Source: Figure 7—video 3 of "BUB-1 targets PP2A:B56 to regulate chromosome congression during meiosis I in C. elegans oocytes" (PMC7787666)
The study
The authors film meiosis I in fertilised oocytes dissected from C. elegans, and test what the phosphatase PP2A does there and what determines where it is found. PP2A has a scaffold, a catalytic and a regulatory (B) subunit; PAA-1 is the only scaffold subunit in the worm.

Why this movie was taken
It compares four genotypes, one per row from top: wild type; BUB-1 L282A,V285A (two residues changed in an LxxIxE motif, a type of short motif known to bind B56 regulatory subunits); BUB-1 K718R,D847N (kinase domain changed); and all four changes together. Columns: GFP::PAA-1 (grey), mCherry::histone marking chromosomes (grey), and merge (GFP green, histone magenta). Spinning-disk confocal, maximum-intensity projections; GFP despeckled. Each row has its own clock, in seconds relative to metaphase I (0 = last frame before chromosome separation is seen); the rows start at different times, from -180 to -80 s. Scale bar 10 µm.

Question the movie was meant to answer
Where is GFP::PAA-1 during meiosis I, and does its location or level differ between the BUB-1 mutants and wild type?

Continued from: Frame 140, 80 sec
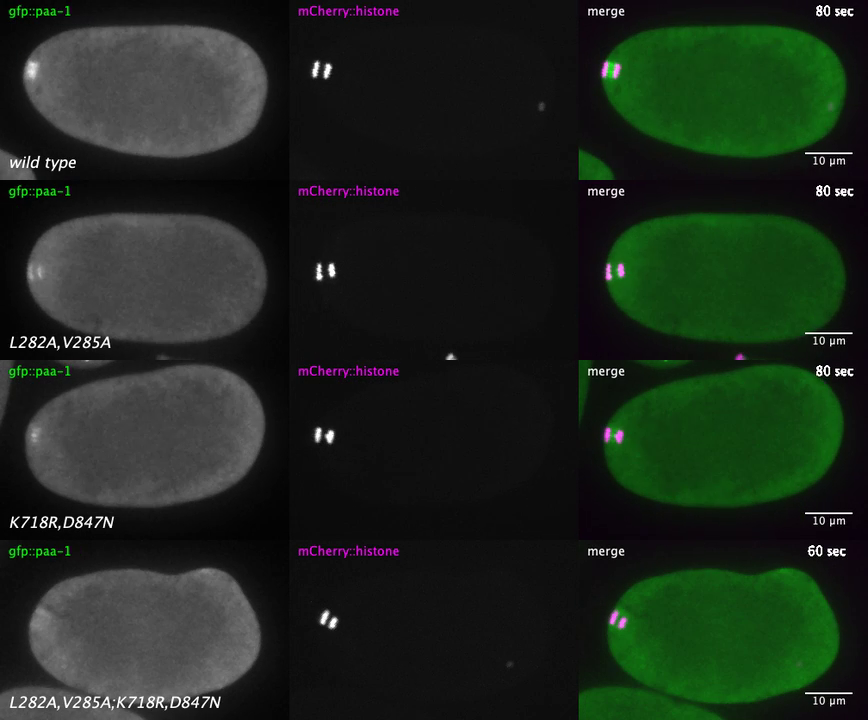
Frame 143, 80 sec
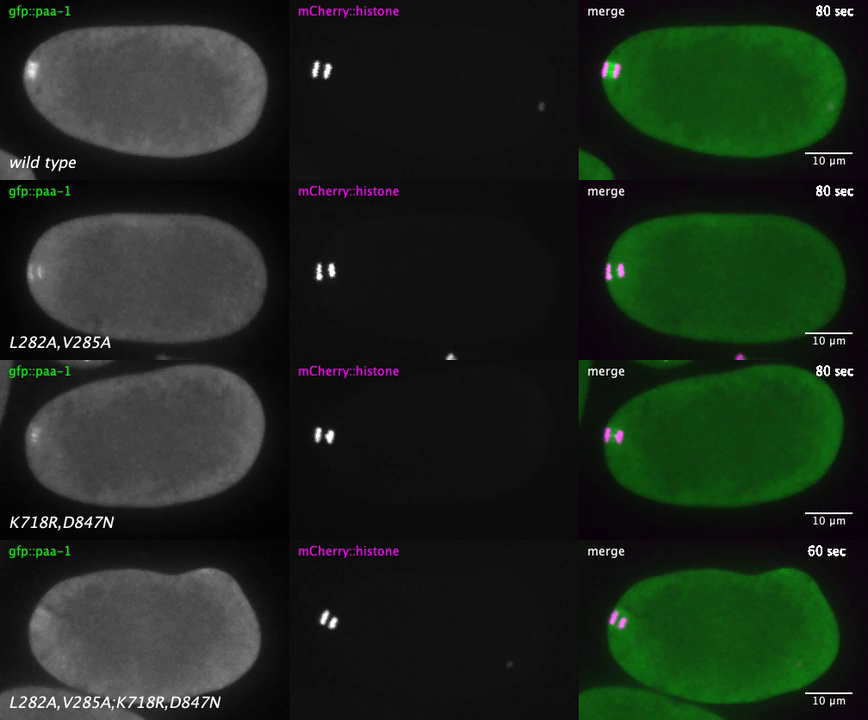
All four oocytes are held at their last time points (80 s, or 60 s for the combined mutant), so no further segregation or PAA-1 movement has occurred. The stillness does not mean that anaphase has stopped, and polar body formation lies beyond what is shown.

At these end points, wild-type PP2A is still concentrated between the separated homologues. The motif mutant keeps two PAA-1 stripes on the inner faces of its chromosome sets but only about a third of the wild-type signal midway, the kinase-domain mutant a few central foci at about half the wild-type level, and the combined mutant a diffuse haze with no focus, although its comparison belongs at 60 s. All four oocytes retain a broad cytoplasmic PAA-1 pool, in the mutants at roughly 80–90% of the wild-type level, so the mutants appear to lose mainly localisation rather than the scaffold itself. This fits BUB-1's motif and kinase domain both helping to concentrate PP2A on the meiotic apparatus, probably through B56 for the motif. Homologues still separate in every row, but one oocyte each cannot establish accuracy.

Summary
These oocytes divide homologous chromosomes on a small acentrosomal spindle near the cortex, and PAA-1 reports where PP2A gathers while this happens. In the wild type at -180 s, PAA-1 forms a band at the paired bivalents between two flanking patches, probably the poles. From about -80 to -20 s, the bivalents regroup and move cortexward while PAA-1 draws into a compact focus over them, consistent with spindle shortening and rotation. Homologues are visibly apart by 20 s, and from 20 to 80 s PAA-1 peaks in the gap between the two sets. The summed local signal does not rise as this peak forms, and signal over the chromosomes falls. PP2A therefore seems to be handed from chromosomes to the central spindle.

The mutants also compact their bivalents and separate homologues; the kinase-domain mutant's split is clear only by 40 s. What they lose is mainly concentrated PAA-1 at chromosomes and later between homologues. Probable pole patches remain, near wild-type brightness in the motif mutant and, on one side, in the combined mutant at -60 s. Strong PP2A focusing is thus not needed for separation to start, although the movie does not test alignment quality or segregation accuracy. Polar body formation is not shown.

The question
The movie answers this partly: location clearly, the genotype effect suggestively. Wild-type PAA-1 is at chromosomes and probable poles at -180 s, over chromosomes at -20 s, and between homologues at 20–80 s, above a broad cytoplasmic pool. Above cytoplasm, chromosomal PAA-1 at -80 s is about 70% of wild type in the motif mutant, 50% in the kinase-domain mutant and 35% in the combined mutant. At 60 s the signal midway between homologues is about 40%, 50% and 30% of wild type. The motif mutant then has stripes on or just inside its chromosome sets, at about the wild-type on-chromosome level; the kinase-domain mutant has dim central foci; the combined mutant has only a diffuse haze. Both BUB-1 regions therefore probably contribute. One oocyte per genotype cannot establish effect size or exclude differences in spindle orientation.

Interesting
1. The single mutants keep different anaphase PAA-1: stripes at the chromosomes without the motif, central foci without the normal kinase domain (60–80 s). Companion movies agree: the motif mutant again shows paired stripes of PAA-1, and the B56 subunit PPTR-2 sits at both chromosome sets in the motif mutant, in a central line in the kinase-domain mutant and diffusely in the combined mutant. The two regions may support different PP2A pools. Confidence is moderate. In other work the BUB-1 kinase domain recruits the microtubule regulators HCP-1 and CLS-2 to kinetochores and rings independently of kinase activity (PMC10005782), so this mutation may not act through catalysis alone. Imaging BUB-1 with B56 in many oocytes would show whether the mutant proteins still localise.

2. The combined mutant's PAA-1 caps and ring surround dim chromosomes from -80 to 20 s, and the ring is lost by 60 s. Some PP2A probably reaches the poles and spindle periphery independently of both regions, then leaves as the spindle is remodelled. The ring is clear, the cause uncertain. BUB-1 depletion, other B subunits and a tubulin marker would help.

3. The kinase-domain mutant's homologues part unevenly: histone still bridges the gap at 40 s but falls to the wild-type level midway by 80 s, although the inner set stays irregular in shape. This could be slightly late separation or only projection of a tilted axis. Confidence is low. Three-dimensional tracking through polar body extrusion, with chromosome counts at meiosis II, would decide.

